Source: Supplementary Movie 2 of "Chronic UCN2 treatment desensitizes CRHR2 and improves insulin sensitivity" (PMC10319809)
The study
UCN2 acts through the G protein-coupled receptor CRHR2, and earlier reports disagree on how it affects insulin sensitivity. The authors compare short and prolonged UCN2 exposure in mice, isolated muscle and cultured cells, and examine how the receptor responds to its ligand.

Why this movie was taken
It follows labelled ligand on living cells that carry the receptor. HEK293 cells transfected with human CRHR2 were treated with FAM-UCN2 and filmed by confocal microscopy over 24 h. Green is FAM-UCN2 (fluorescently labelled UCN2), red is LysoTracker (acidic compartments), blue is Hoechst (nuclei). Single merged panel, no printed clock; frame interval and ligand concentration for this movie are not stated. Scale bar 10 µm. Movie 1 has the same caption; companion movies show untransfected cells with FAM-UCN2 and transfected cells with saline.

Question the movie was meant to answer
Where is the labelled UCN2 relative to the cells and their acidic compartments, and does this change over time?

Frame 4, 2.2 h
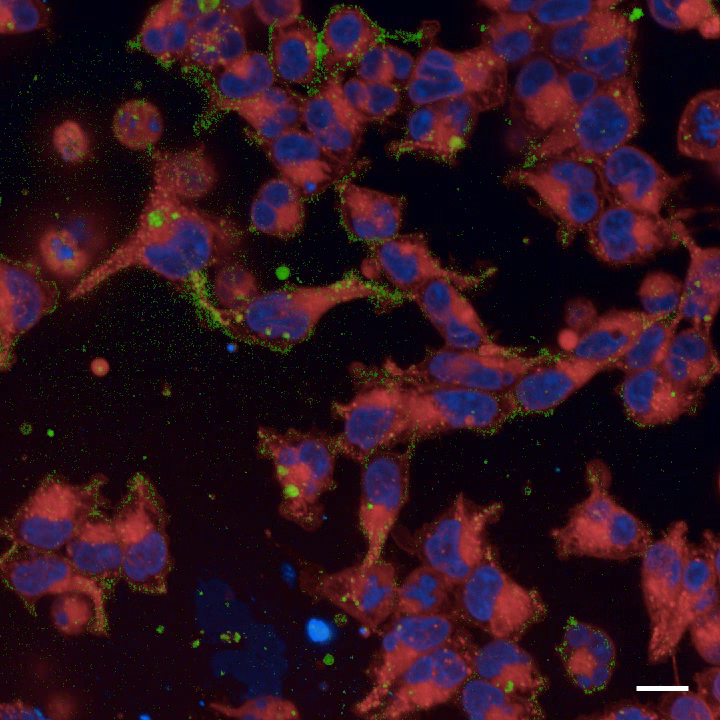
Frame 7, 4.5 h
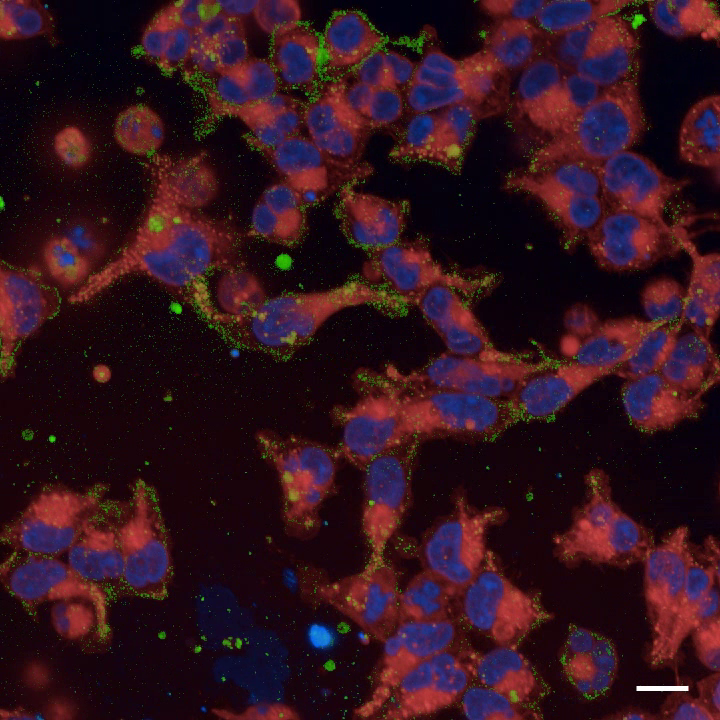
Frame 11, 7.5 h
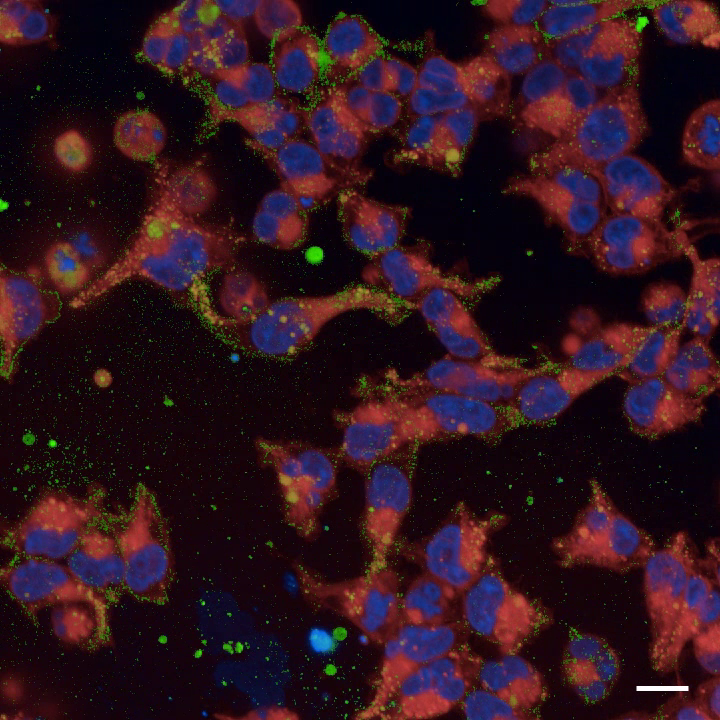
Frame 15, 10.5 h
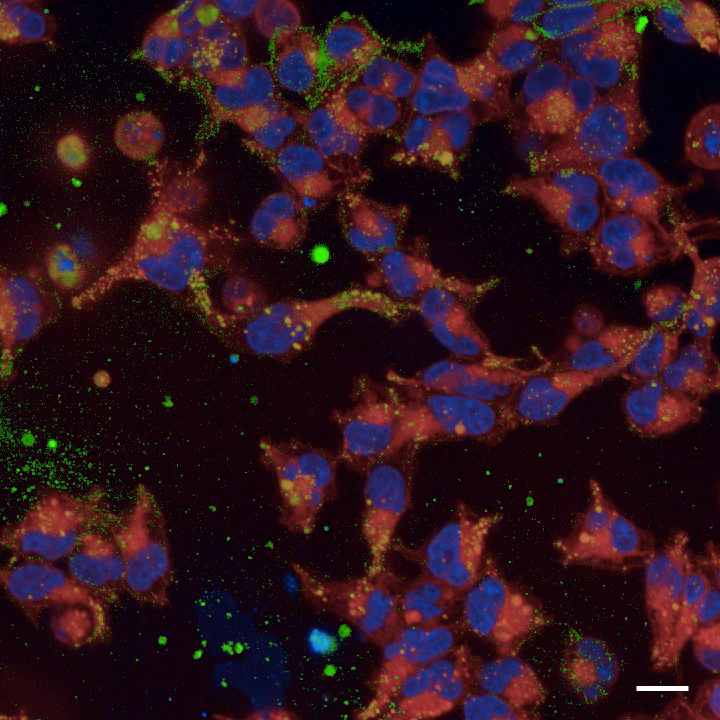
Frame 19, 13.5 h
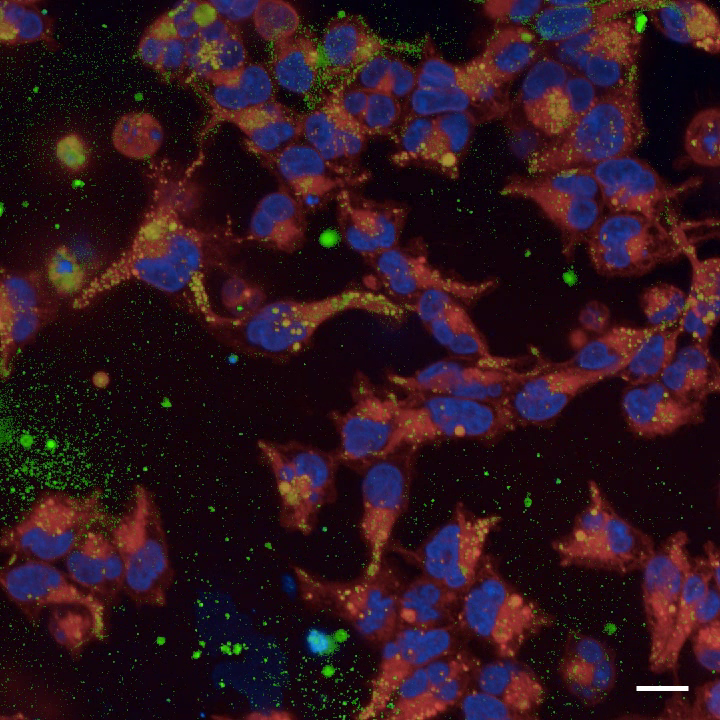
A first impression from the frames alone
Surface ligand persists for many hours before it clears. Seen: the grainy FAM-UCN2 rim is widespread by the second distinct image, strongest near the 5-6 h labels, and still dense on some cells past 10 h. Known: agonist-occupied class B GPCRs usually begin internalising within minutes. Inference: surface residence here is longer than simple arrestin-driven uptake predicts. Saturated endocytosis from overexpression, repeated recycling with ligand still bound, a slowly internalised receptor pool, or continued rebinding from the medium could each cause it. This matters because net receptor loss over prolonged exposure could be a slow recycling failure rather than fast removal. Surface and shallow endosomes cannot be separated in one plane.

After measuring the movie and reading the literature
Labelled hormone rims cells for many hours
In two movies, a glowing version of the hormone urocortin 2 builds up along the edges of 36 of 92 receptor-transfected cell regions for hours but is still above half strength at ten hours in only 13 of them, and because no movie tracks one batch of hormone, this does not show that uptake is slow.

The mechanism is untested: no movie has a ligand pulse, washout, acid strip or receptor label, and the paper does not describe its live protocol. What follows separates what is seen from what is inferred.

Seen. When HEK293 cells transfected with human CRHR2 meet fluorescent UCN2, some cells acquire a green edge and the hormone later gathers in acidic compartments. After removing nine duplicated frames the movie has 25 images, consistent with one per hour. Counting regions around nuclei, 19 of 51 in this movie and 17 of 41 in Movie 1 gain a rim; 0 of 45 untransfected regions with ligand and 0 of 36 transfected regions with saline do. Of these 36, 33 peak at 3 h or later. Long persistence is less common: 13 of 36 remain above half-peak at 10 h, 11 of them in this movie and only 2 in Movie 1. Of the three places the first reader named, the upper pair fits (half at 12 h), while the central cell and lower-left cluster are near zero by 10 h. The observation is thus right for an hours-long rim and too broad for 'past 10 h'.

Inferred. A rim fed by ligand apparently left in the well does not measure how long a receptor or hormone molecule stays outside. It is still growing hours after addition, and interior yellow has already risen by the rim's peak in 22 of 33 assessable regions, while both controls stay flat. In the other 11 it had not risen, and a second, colour-free interior measure rose in the saline control as well and was dropped. So early uptake is seen in many rim-bearing cells, not all. In the paper's fixed assay surface CRHR2 falls from about 69 to 44 per cent, with 30 min of agonist given in Methods, though the tag position is reported inconsistently. Fluorescein dimming in acid (established knowledge) would further hide early uptake. I judge steady binding with ongoing uptake the best account, about 60 per cent. Recycling, shown for the glucagon receptor over minutes, and overloaded endocytosis may contribute; brighter rims last longer in Movie 1 but not here. A slow receptor pool is not excluded.

The source paper already states that FAM-UCN2 accumulates at the surface in the first few hours and then co-localises with acidic compartments, and shows a 3 h rim in Fig. 4F. What is added is only a duration and its spread between cells in two movies. It is a modest refinement of a reported result and is scored low.

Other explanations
None of these is directly tested. (1) Overexpression saturating endocytosis, about 0.3 as a contributor: rim strength against persistence is rho 0.79 (p=0.04, 7 cells) and 0.60 (44 tiles) in Movie 1, but 0.00 (17 cells) and 0.09 (48 tiles) in the main movie; thresholding biases towards a positive result. (2) Receptor recycling under a steady surface pool, as for the glucagon receptor (PMC8363841), about 0.35 as a contributor: compatible. (3) Slowly or non-internalising receptor pool, about 0.2: Fig. 4E leaves much receptor outside, and 11 of 33 regions show no early interior rise. (4) Recycling with ligand still bound, about 0.05. (5) Rim is mainly shallow endosomes, about 0.15: peak lies at or just outside the red-defined edge and on thin protrusions, but that edge is no membrane marker. (6) Sticking, bleed-through or edge artefact, below 0.05: 0 of 81 control regions. (7) Slow ligand delivery explains the slow rise, about 0.25 as a contributor: concentration not stated. (8) Rim decline is only bleaching, below 0.1: interior green rises meanwhile.

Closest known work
Nearest: the source, PMC10319809 (opened, passages and Methods): same phenomenon as 'first few hours'; left as new is only a duration and spread (33 of 36 regions peak at 3 h or later; 13 of 36 above half at 10 h). Nearest elsewhere: PMC8363841 (opened, passages): SNAP-glucagon receptor with FITC-glucagon in HEK293T; ligand enters within minutes while receptor looks surface-resident to 40 min because it internalises, deposits ligand and recycles. Same: class B receptor, fluorescein ligand, apparent surface persistence; differs: receptor labelled, minutes, recycling tested; there it is receptor, not ligand, that stays. PMC7226788 (opened, passages): review; CRF1 recycling in 2-4 h after CRF, slower after UCN1; no CRHR2/UCN2 rim kinetics in those passages. PMC10907292 (opened, passages): VIPR1 internalises without β-arrestin. PMC12262454 (abstract opening only): Gs-coupled receptors in HEK cells differ widely in internalisation. PMC10886364 (opened, no match).

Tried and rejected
Raw rim fraction without baseline misleads after about 12 h because substrate specks and interior signal rise; replaced by excess over flank with debris removed. First threshold sweep printed nothing and was rerun. First per-cell control count was void (3 nuclear regions per control movie); redone with Hoechst from a later frame. Colour-free interior spots rejected as an uptake measure because the saline control rises too. Interior yellow kept because both controls stay flat, though it depends on the red channel, and one Movie 1 region (right-top) loses it after 6-8 h. Rim strength against persistence disagrees between movies. Medium haze rejected as a free-ligand gauge: uneven, near display threshold, fading without receptor too. Searches for CRF2 internalisation kinetics returned no primary paper; absence there is not proof.

